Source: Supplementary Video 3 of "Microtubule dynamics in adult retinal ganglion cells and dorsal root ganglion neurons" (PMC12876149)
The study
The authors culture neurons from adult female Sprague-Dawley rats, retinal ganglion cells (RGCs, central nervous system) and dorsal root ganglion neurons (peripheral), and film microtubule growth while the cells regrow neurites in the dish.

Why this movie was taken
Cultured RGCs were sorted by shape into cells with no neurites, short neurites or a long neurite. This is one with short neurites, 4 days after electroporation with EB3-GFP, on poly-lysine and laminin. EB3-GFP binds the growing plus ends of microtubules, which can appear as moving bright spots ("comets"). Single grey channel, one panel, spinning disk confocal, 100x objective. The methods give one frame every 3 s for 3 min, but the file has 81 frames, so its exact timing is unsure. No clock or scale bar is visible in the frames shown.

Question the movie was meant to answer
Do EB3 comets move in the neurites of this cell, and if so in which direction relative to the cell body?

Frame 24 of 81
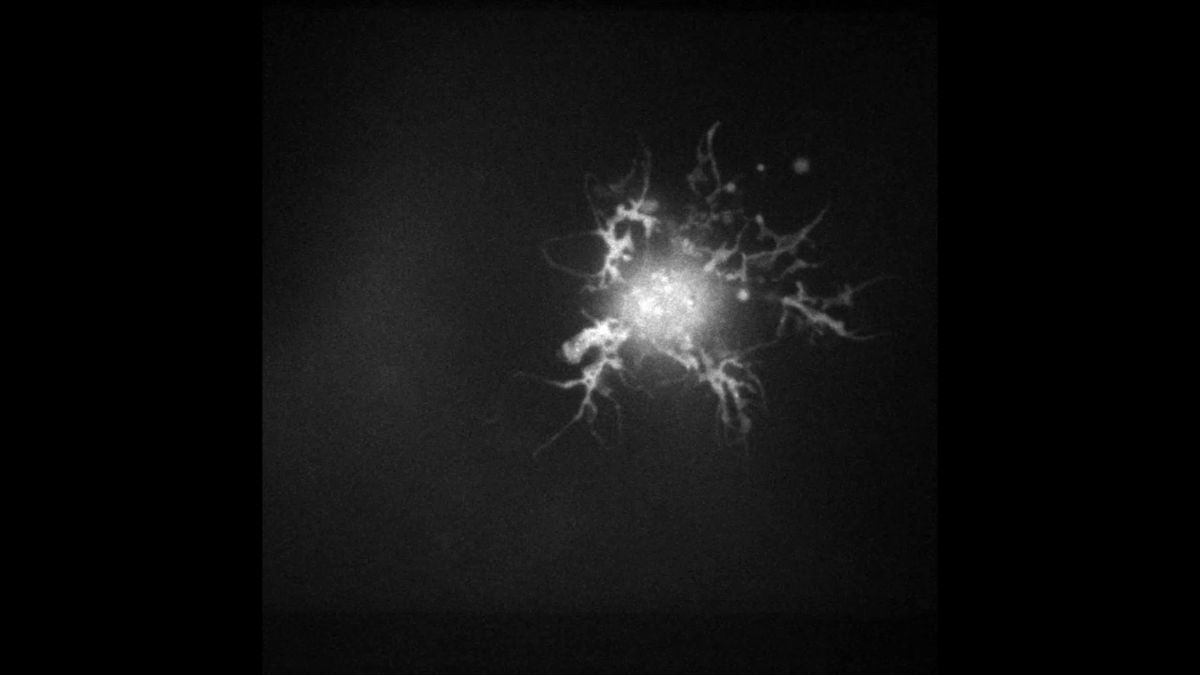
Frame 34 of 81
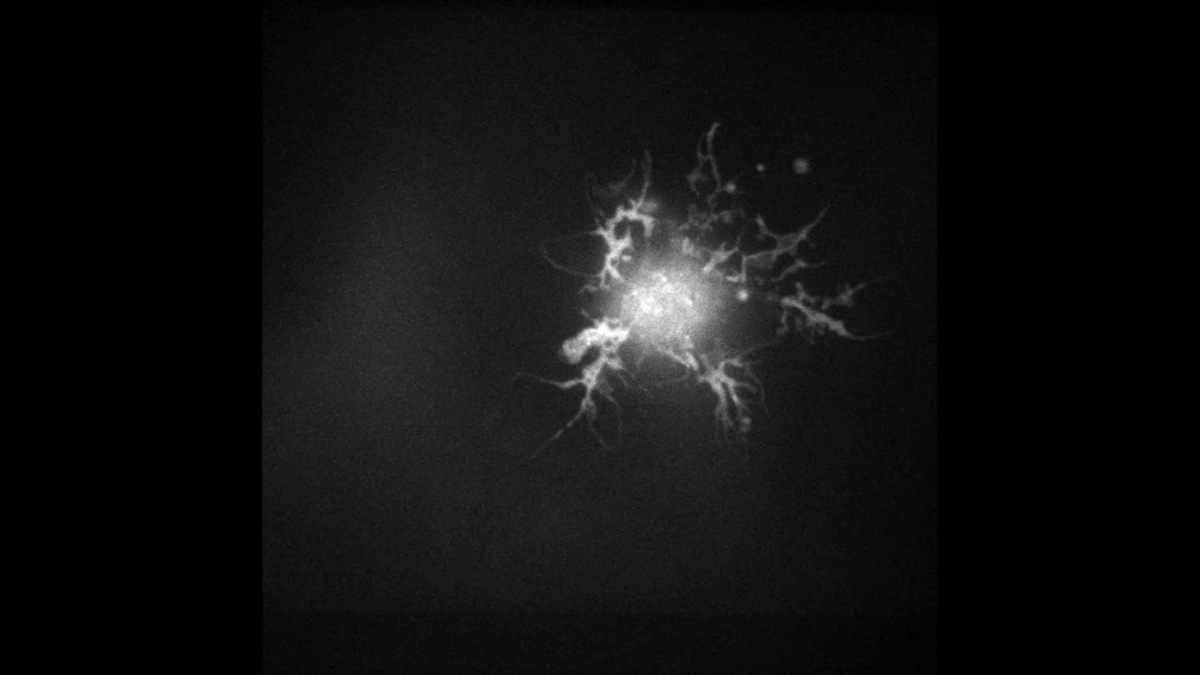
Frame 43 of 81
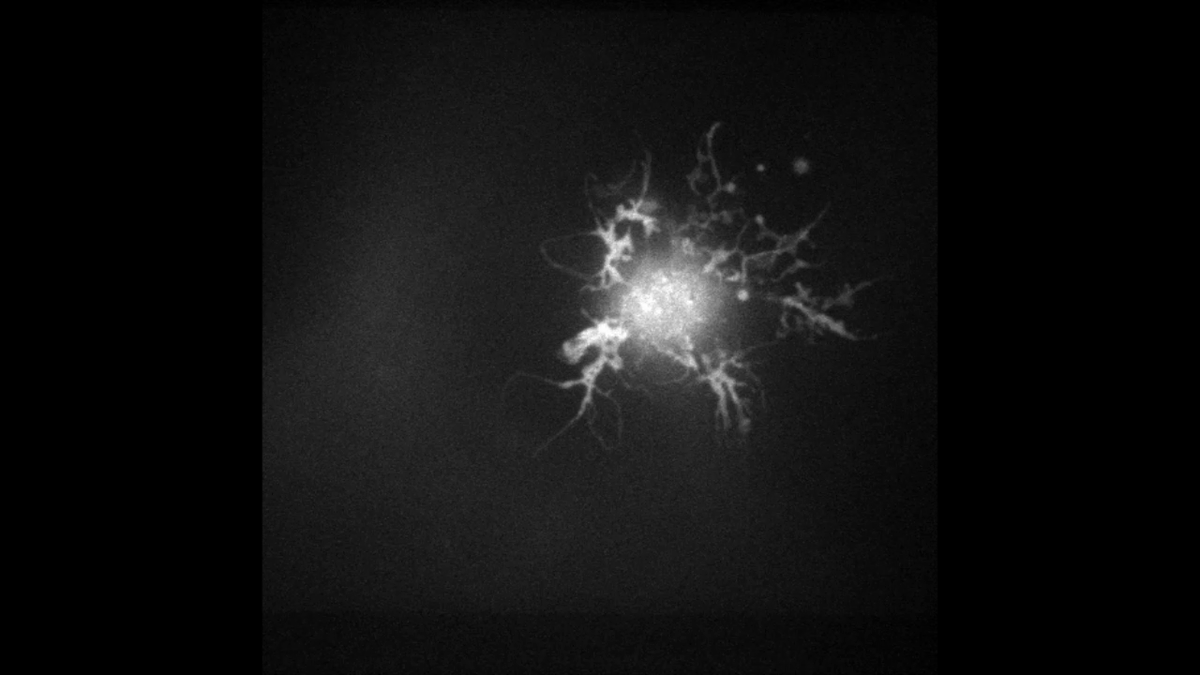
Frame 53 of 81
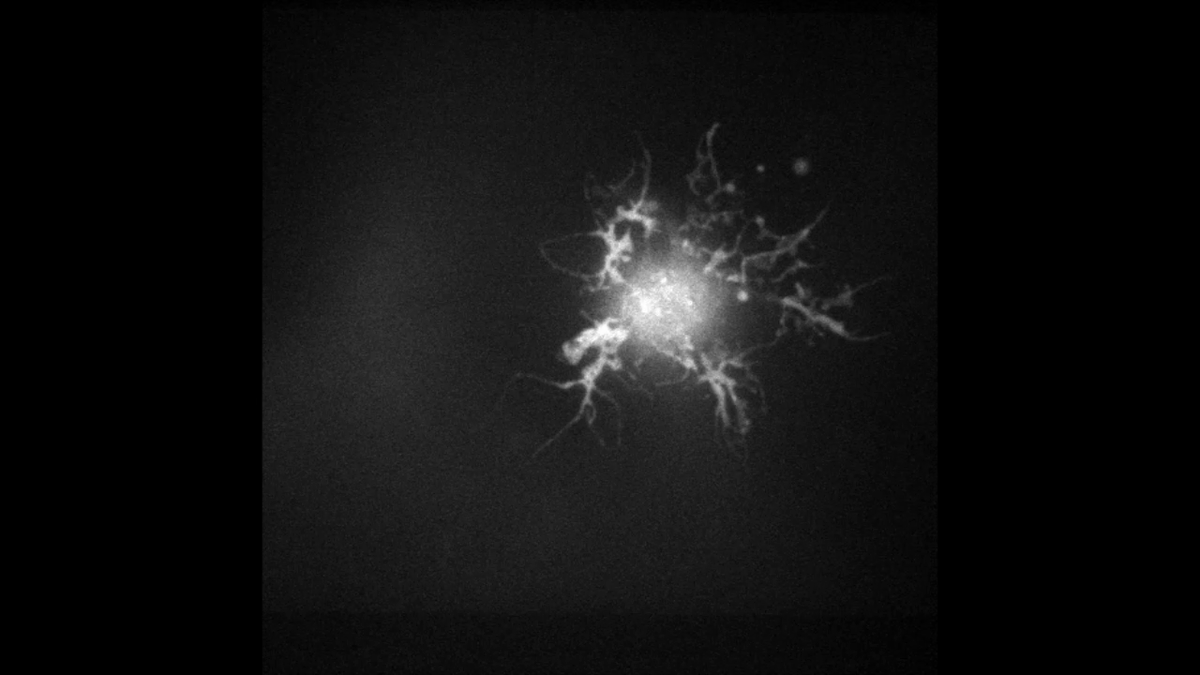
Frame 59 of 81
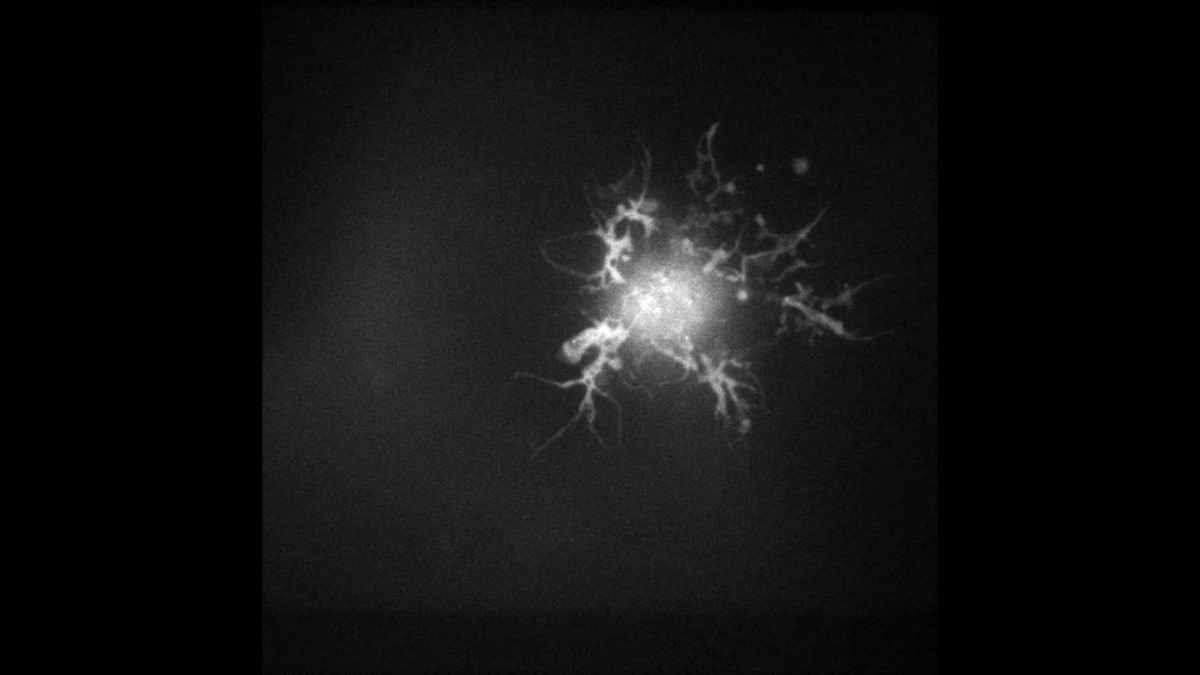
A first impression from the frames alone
Successive EB3-GFP swellings move from tip to base while the tip stays fixed. Frames and notes: swellings leave the distal part of this process at about frames 22, 31 and 49, move toward the soma and reach the thicker neurite. The last slows near the base, and the process does not shorten. Known: filopodia can hold their length by balancing actin assembly against retrograde flow. Inference: discrete packets, rather than smooth flow, suggest intermittent loading at the tip, membrane or cytoplasm waves, or protein riding on actin. Inward plus-end growth on minus-end-out microtubules remains possible. With no scale and uncertain timing, speed cannot separate these. If this motion is common in EB3 movies of short-neurite cells, it could be miscounted as retrograde comets.

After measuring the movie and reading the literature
Inward-moving EB3 spots in thin nerve cell processes
In one cultured adult retinal neuron, bright spots of a microtubule-tip marker move inward along 9 of 11 thin processes measured, and in a second cell 3 of 6 thin side branches chosen also show inward motion while its main neurites show outward motion; whether this is inward flow in filopodia or microtubules growing backwards is untested.

First, what is missing: no actin, tubulin or inert volume label and no drug treatment exists in these movies, so the cause of the motion is untested.

The motion is real. In the thin straight process at the lower left, three of three tracked EB3-GFP spots move from the distal part toward the thicker neurite, at 1.7-2.1 px per frame, slowing toward the base. A direction-neutral measure agrees (+0.72, null SD 0.07). The tip stays within about 2 px and drift is below 1 px. The spots are not measurably wider than the shaft, so 'swelling' is unproven, and they are first tracked some way inside the tip.

The process is not special. In this cell 9 of 11 thin processes score clearly inward, two are unclear and none is outward; of three thicker shafts none is clearly inward. Both arms of the lower loop run inward from its apex, but only one arm of the upper loop does.

Video 1, a long-neurite RGC, serves as a control. Four of four neurite stretches score outward, so the measure can see the opposite direction. Of six side branches chosen, three score clearly inward, one is inconsistent and two were too short. In two cells, then, direction tends to follow process type.

I lean, at about one half, to inward flow in filopodia, perhaps of actin, carrying local EB3-GFP signal. Inward microtubule growth remains a strong rival, at about a third. Several results go against flow: the estimated K3 speed, about 6-8 um/min if Video 1 comets run at the published rate, exceeds the 1-5 um/min quoted for actin flow, though not the spread of a bead measurement; speeds vary threefold between processes; an insensitive linker found three inward tracks on Video 1's distal axon and one outward track in a side branch; and spot shape does not separate the readings. Processes were chosen by eye, unblinded.

The source paper already shows this process. Figure 5A boxes it as K3 and calls it retrograde microtubule movement, and the abstract repeats the claim. It does not raise filopodial flow in the text I read. The cell looks diffusely filled with EB3-GFP, although Methods exclude such cells. The printed blue kymograph does not look like mine; that is by eye and proves nothing alone.

Inward flow in filopodia is well known. What remains new is the split within Video 1 and a caution for this paper's short-neurite claim: these traces cannot yet be scored as microtubule polarity. Nocodazole against blebbistatin, with an inert fluorescent protein co-imaged, would decide.

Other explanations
(1) EB3 comets on minus-end-out microtubules growing inward, the paper's reading: about 0.35. For: discrete spots, EB3 label, speed 1.2-1.7 times Video 1 comets (1.25-1.5 px/frame). Against: inward in 9 of 11 thin processes, in both arms of the lower loop, and in 3 of 6 chosen side branches of a cell whose 4 neurite stretches are outward. Untested: nocodazole, tubulin label. 
(2) Microtubules or plus ends dragged inward by actin or by dynein-driven flow: about 0.09. Not separable by direction. 
(3) Twist, buckling or focus change travelling along the process: about 0.05. In K3 the lateral centre is the same with and without packets (-1.5 px); other processes were not checked. 
(4) Noise, drift, bleaching or splice: under 0.01 for K3; shuffled nulls, drift under 1 px, and a mean intensity that rises.

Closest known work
Nearest opened: PMC12876149, same process and direction, read as retrograde comets. What is left as new: the process-type split within Video 1, the lower-loop convergence, and the flow alternative. 
PMC2518865 (opened passages): particles and actin speckles move tip to base on filopodia with actin flow, blocked by actin and myosin drugs; cargo is outside the membrane, no neurons, no EB3. 
PMC8960877 (opened passages): retrograde flow, twist and buckling of the filopodial actin shaft; Lifeact and beads, non-neuronal. 
PMC6056669 (opened passages): EB3 comets in adult DRG growth cones 82-88% anterograde; suggests actin flow may move growing microtubules backward at the periphery; no filopodial packets in the passages read. 
Search abstracts only, not opened: PMC2639383 (Arp2/3 puncta in filopodia); PMC9635824 and PMC9635826 (microtubule array flow in developing neurites); PMC12661437 (EB3 condensates); PMC5537610 (drebrin/EB3). 
In my few title-and-abstract searches I found no paper showing EB3-GFP packets carried by filopodial flow and counted as retrograde comets; that is weak evidence of absence.

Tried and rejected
Comet-tail test: not decisive; K3 spots trail/lead 0.93-0.96, Video 1 outward comets 1.10-1.25. Unguided linker: insensitive; it missed tracks visible in process B, the lower loop's left arm and several side branches, so its zeros are not used; its results against my reading are three inward and no outward tracks on the distal Video 1 axon, and one outward track in branch 534,502. First tip estimate too noisy, replaced by 9-frame averages. Video 1 branches 350,259 and 299,307 too short to score; 316,345 inward index 0.54 (null SD 0.14) but best speed at the search limit in the outward sense. Upper loop lower arm (+0.06) and process H (+0.11) not clearly directional. Video 6 has a large discontinuity near frame 14 and noisy filopodia. One V6 kymograph, of feature 525,232, shows a bright diagonal toward the tip, possibly shape change. Absolute speed: no reliable scale, and frame interval unsure.

